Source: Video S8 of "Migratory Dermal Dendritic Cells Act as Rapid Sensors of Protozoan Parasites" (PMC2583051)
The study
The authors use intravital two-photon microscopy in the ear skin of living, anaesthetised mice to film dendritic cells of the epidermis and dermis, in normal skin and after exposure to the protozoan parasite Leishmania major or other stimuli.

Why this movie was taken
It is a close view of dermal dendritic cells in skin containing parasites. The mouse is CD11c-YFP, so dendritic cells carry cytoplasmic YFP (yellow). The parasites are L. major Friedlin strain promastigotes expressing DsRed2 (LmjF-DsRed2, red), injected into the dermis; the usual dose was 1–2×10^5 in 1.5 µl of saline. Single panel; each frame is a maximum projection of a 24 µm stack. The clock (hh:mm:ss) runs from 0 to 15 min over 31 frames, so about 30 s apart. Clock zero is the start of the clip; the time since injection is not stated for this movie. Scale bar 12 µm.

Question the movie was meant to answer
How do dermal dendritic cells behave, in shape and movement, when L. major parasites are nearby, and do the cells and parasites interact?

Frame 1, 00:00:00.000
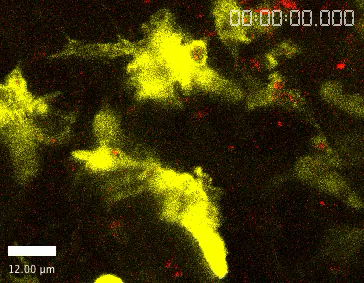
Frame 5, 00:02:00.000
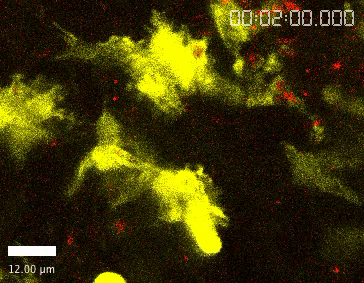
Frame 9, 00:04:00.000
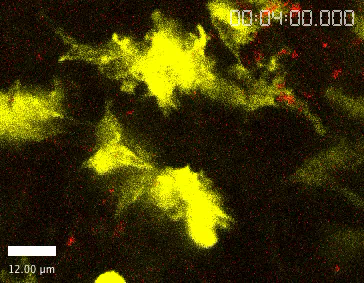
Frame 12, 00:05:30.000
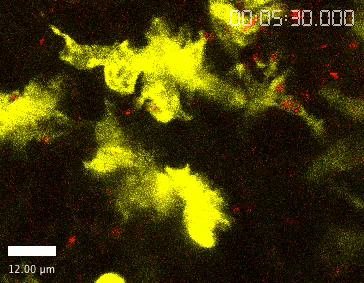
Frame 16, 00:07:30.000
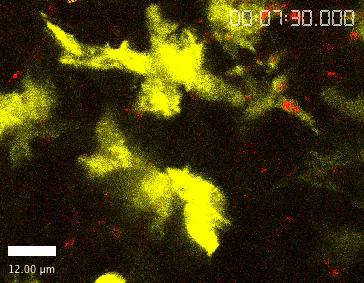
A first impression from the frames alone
One parasite seems parked for most of the movie until a lobe grows onto it. Seen: a DsRed2 spot recurs within about 1-2 µm of one place, faintly at 00:00-00:30, clearly from 02:30 to 07:30, and again from about 10:30 to 15:00 at the left lobe's tip. Between, the lobe spreads over it. The cell formed a pocket around a different particle about 7 µm away while this one was left alone for minutes. The spot does not travel after contact. Inference: the parasite is stuck in matrix or dead, and the lobe uses it as an attachment point. The early contrast could mean the cell reacts more to moving or newly arrived parasites. The fixed spot also argues against lateral drift nearby.

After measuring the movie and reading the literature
Parked red spot fades as cell arrives
In living mouse skin one parasite-sized red spot stays within about half a micrometre of one place for some seven minutes beside a dendritic cell, but it fades just before the cell covers that place, so this film does not show that the cell took hold of it.

Dermal dendritic cells in mouse ear skin pick up injected Leishmania major, and this field is the authors' main example. The first reader noted one parasite that seemed left alone and then grown onto. This rests on one spot, one cell and one movie, seen as a projection; depth, viability and red autofluorescence could not be tested (S3 shows no red channel).

The first half is real. For 7-8 min the spot keeps its place with SD 0.3-0.4 µm and recurs in 15 of 16 frames. In that time the cell encloses another particle 6.8 µm away, first detected at frame 11 and in the pocket at frame 12. Persistence is ordinary: 16 loci in the field last 12 or more of 16 frames, and S9, the one other movie with labelled parasites, has a spot parked for 25 min.

The second half is not secure. Net red at the site falls 3628, 2149, 1536, 577 in frames 14-17, before full cover. Pasting the earlier spot onto the later YFP predicts 1048-2928 at frame 17, so display masking does not explain that loss. A second spot brightens 3-4 µm away in frames 16-17 and becomes the parasite finally captured. It may come from the pocket, as the arrows of Fig 6A imply, or be the parked one set loose. In frames 18-27 the yellow hides red. A red patch is back at the lobe tip in frames 28-31, 0.5 µm from the early place and with fitting brightness under one merge model, yet only near the 5% level against matched yellow pixels. I rate same and different particle as about equal.

Anchoring and a preference for moving parasites are untested. The lobe overshoots the spot by 2 µm and then holds an edge there. Only 3 of 8 persistent loci ever had bright YFP within 2 µm, so 'ignored' cannot be counted. A bead at a process tip in S10 moves some 3 µm, so it is no clean example of anchorage. The drift argument is inconclusive.

The source paper counts non-ingested neighbours (Table 1) and allows for dead parasites, but does not discuss this spot (Figs 5-7 and S3 viewed). The nearest paper opened says promastigotes are quite immotile in skin and need no beating for uptake. What remains is a caution: identities across frames 15-17 are ambiguous, including that of the captured parasite.

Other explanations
These overlap and do not sum to 1.
1. The parked particle is the traveller: released at frames 15-17, then chased and captured (about 20%). For: its red falls below the masking prediction as the new spot rises beside it; frame-16 red forms a 6.8 µm streak joining them. Against: both are visible in frame 16; the pocket particle vanishes at the same time and the Fig 6A arrows follow that one; a late patch lies at the old place.
2. Late patch is another particle or a depth overlap (about 50%). For: about 10 unreadable frames; signal near the 5% level. Against: 0.5 µm from the early place; about 0.013 peaks expected by chance in a 3 px disc per frame; brightness fits an unchanged spot under a maximum merge.
3. Lobe anchors on the parasite (about 8%). For: edge holds at x 122-126; a process tip rests on 1 bead in S10. Against: 2 µm overshoot first; contact hidden; bead moves with the tip.
4. The cell reacts more to moving or new parasites (about 7%). For: 1 pocket particle enclosed within a frame of its detection; S9 similar in outline. Against: the lobe was already next to the pocket particle; of 8 persistent loci checked only 3 ever had bright YFP within 2 µm, so too few to call 'ignored'.
5. Autofluorescent matrix spot (about 10%). For: fixed, small. Against: brightening over frames 1-14 and fading at 16-17. Untested in a red control.

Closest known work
Nearest opened: PMC12233823. It states that fresh promastigotes were found quite immotile in skin by two-photon imaging and that flagellar beating is not needed for phagocytosis in vitro, and shows immotile L. mexicana mutants establish infection. Same: immobile parasites in skin are ordinary and can be taken up. Differs: no dendritic-cell filming. Left as new: only this one-cell sequence, whose key step is unproved.
PMC2583051 (source, opened): same cell; capture shown; no parked-versus-moving comparison.
PMC2684641 (opened): phosphatidylserine-positive, non-viable promastigotes about 9% of stationary L. amazonensis cultures, and internalised by macrophages. Differs: species, in vitro.
PMC4857439 (opened): review; promastigotes attach to and move through collagen I; stiffness slows them.
PMC7660907 (opened): L. major and dermal macrophages; passages found were not on motility.
PMC2606057: not in the open collection, NOT read. PMC3994643, PMC3280984: search results only.

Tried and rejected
Noise: rejected for frames 1-16. Saturation: at most 5% of pixels at the site. Masking: explains frames 18-27 under a maximum merge but not the low value at frame 17. Red autofluorescence: tried S3, not testable because no red channel is shown. Drift: my first draft said the other spots all moved down; that was too strong, 1 of 5 moves up and the yellow disc moves sideways, so the drift argument is inconclusive in both directions. 'Ignored': only 3 of 8 loci ever within 2 µm of bright YFP. Motility cue: one search of titles and abstracts found no direct report, weak evidence.

